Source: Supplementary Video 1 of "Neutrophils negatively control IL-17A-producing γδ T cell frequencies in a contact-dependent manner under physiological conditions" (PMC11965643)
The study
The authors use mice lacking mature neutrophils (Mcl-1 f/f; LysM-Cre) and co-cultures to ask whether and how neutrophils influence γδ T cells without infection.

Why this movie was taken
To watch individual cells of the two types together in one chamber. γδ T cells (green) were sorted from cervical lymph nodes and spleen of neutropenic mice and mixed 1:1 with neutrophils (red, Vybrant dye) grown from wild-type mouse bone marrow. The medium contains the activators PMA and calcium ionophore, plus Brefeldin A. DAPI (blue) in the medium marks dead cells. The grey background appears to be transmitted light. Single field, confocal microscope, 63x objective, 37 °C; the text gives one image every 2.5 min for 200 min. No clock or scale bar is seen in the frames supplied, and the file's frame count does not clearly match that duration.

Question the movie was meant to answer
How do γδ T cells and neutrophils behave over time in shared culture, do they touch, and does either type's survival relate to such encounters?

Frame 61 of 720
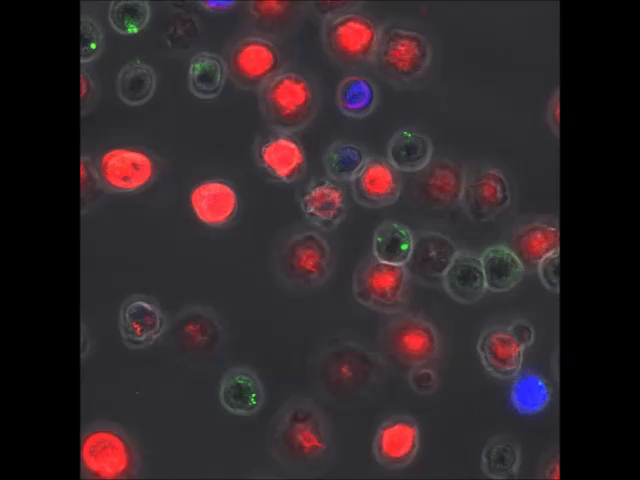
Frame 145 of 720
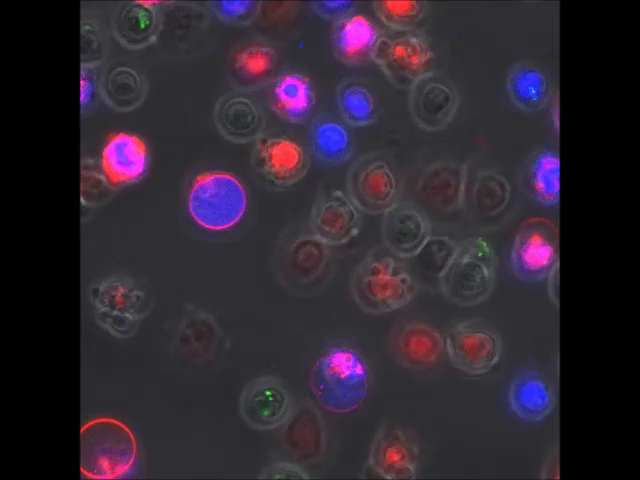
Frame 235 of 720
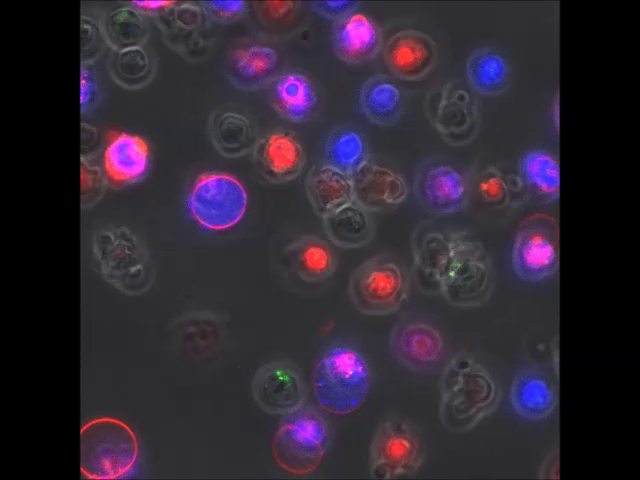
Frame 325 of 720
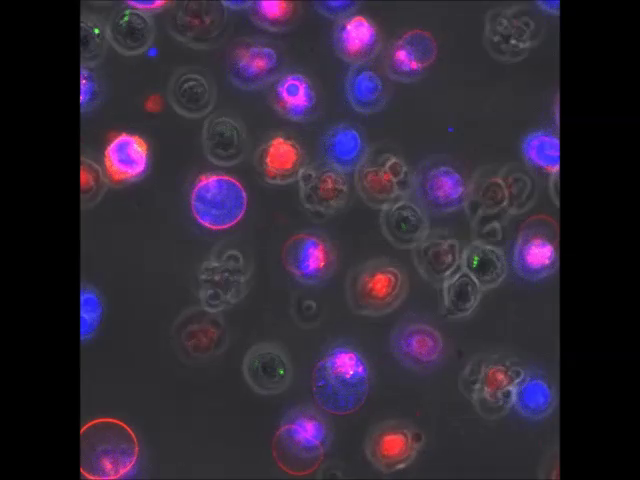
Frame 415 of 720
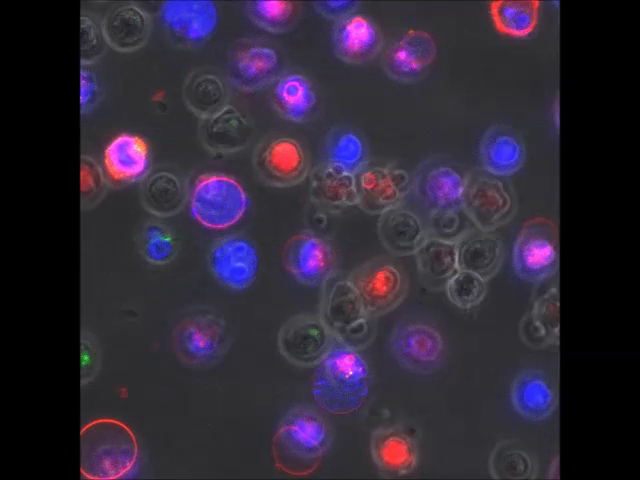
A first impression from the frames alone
Dim, spread neutrophils contract into compact Vybrant-bright bodies shortly before they admit DAPI. Seen: the mid-field cell is dim and spread at frame 224, compact and bright at 235, dim again at 245 and DAPI-positive by 265. The isolated cell is dim through about frame 285, brightens over 306-346, then stains over 367-407. Two lower cells brighten or compact around frames 102 and 163 as they balloon. Inference: a contraction or loss of adhesion may come before membrane failure, giving a visible warning minutes to tens of minutes ahead. It is not a strict commitment step: the lowest neutrophil compacts by frame 245 but stains only around 509, and others compact and survive. A rise into the focal plane would also brighten a cell.

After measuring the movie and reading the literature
Some flattened neutrophils round up before dying
In one movie, four of the six spread-out, dim neutrophils that died became compact and bright 2.5 to 10 minutes before a dead-cell dye entered, which fits the rounding-up already described for activated neutrophils and is not a reliable warning because as many similar brightenings were not followed by death.

No z-stack, chromatin dye or inhibitor is available, so height, NETosis and contraction cannot be tested here. What can be counted is modest: of six spread, dim neutrophils that died, four became compact and bright one to four images (2.5-10 min) before DAPI entered. One brightened in the same image as staining and one 77 minutes too early. Ten other neutrophils were still bright when they died and gave no event by this test.

The movie holds 80 real images. Over the first 10-15, stimulated neutrophils spread on the glass and several fade, as expected if they sink below a fixed confocal slice. The mid-field cell then climbs from a red peak of 46 to 195 between t23 and t25 and begins to stain at t28. The first lower cell brightens at t8 and stains at t12, and a cell the reader did not list brightens at t20 and stains at t21. The isolated cell is only partly good: its rise starts with a field-wide red step at t33, and its own rise, at t37-39, leads DAPI by one or two images. The second lower cell, which the reader listed, shows no lead at all.

Focus drift does not explain the main rises. The four cells brighten 1.8- to 2.4-fold while other live cells stay at 0.94-1.03. Other dim live cells brightened in 2 of 30 matched windows. Integrated red rises equally in wider windows, so red is not just gathered in-plane, though saturation and unknown display scaling limit this. The transmitted outline does not confirm shrinkage; in the mid-field cell it looks wider by t27-28. Rounding with gain in height is therefore the better inference, and active contraction is unproven.

As a warning it is poor. Four of eight strong brightenings were not followed by death within four images, and ten of fourteen under looser thresholds. Timing against chance gave P = 0.015 without the same-image cell, about 0.07 with it, on cells chosen after viewing.

The source paper uses the movie for T-cell death. Its passages on the movie, Figures 4 and 5 and the supplement do not describe neutrophil rounding. Neubert 2018 already showed that PMA-treated neutrophils flatten, then retract, round up and gain height before rupture, and a later study found similar height recovery with PMA and ionophore. Only the setting is new, plus a weak hint, from two cells, that rounding may reverse. The finding is a small illustration of a known step.

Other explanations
1. Whole-field focus or gain change: real at t33 and t48 and it contaminates the start of N17's rise and two N9 events. As the explanation of the four main rises: 3%, because other live cells had median ratios 0.94-1.03 over the same images.

2. Contraction or loss of adhesion as a distinct step that leads to membrane failure (the reader's reading): 10%. For: compact red body, smaller radius of gyration. Against: integrated red rises, outline not clearly smaller, N11 and N20 compact and live on for over an hour or nearly so. Needs inhibitors; cannot be run.

3. Swelling or leak already under way with dye redistribution: fits N19 and late N18; does not fit N13 at t25-26. About 10% as the main cause across cells.

4. Ordinary motility or blebbing lifting the cell: explains N9, N14 and N11; chance coincidence with death in the four cells is not firmly excluded (P about 0.07 with N19 counted against; 2 of 30 matched windows). A few percent to 10%, overlapping with the above.

5. DAPI bleed into red: rejected, DAPI at baseline as red first rises in N10, N13, N17 and N18; cannot be excluded for N19, where both rise in the same image.

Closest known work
PMC6138659 (Neubert 2018; opened at keyword passages) is the nearest. Same: PMA-treated neutrophils flatten, then retract, round up and gain height (z-stacks, AFM) before membrane rupture; the three phases also with calcium ionophore. Differs: human neutrophils, chromatin and membrane dyes, height measured. Left as new here: only the setting (mouse marrow-derived cells, PMA plus ionophore, T cells present) and a hint that rounding can be transient.

PMC10418979 (2023; opened at keyword passages). Same: PMA or A23187 spreading with height loss, then gradual height gain with nuclear swelling before NET release. Differs: fixed time points.

PMC5423591 (2017; opened at keyword passages): PMA and ionomycin follow different live courses; rounding is not measured.

Thiam 2020 (PMC7132277) could not be opened and is not used as evidence.

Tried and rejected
1. File frames as time points: only 80 distinct images.
2. Automatic tracks failed for N8, N9, N11, N16, N22, N23, N24; four remeasured in fixed windows, N16, N22 and N24 dropped. Dropping them is a selection.
3. Fixed DAPI threshold caught passing neighbours (N7, N8, N14; N11 at t23); onsets checked by eye and by sustained signal. The sustained test itself misdated N2 (drifting baseline).
4. Phase-ring radius as a contraction test: inconclusive.
5. Timing null of 0.015: weakened to about 0.07 once N19 counts as a failure.
6. Field-wide focus for the main rises: tested against other live and dead cells and rejected.
7. Red gathered from outside the window: rejected, same rise at 28 px.

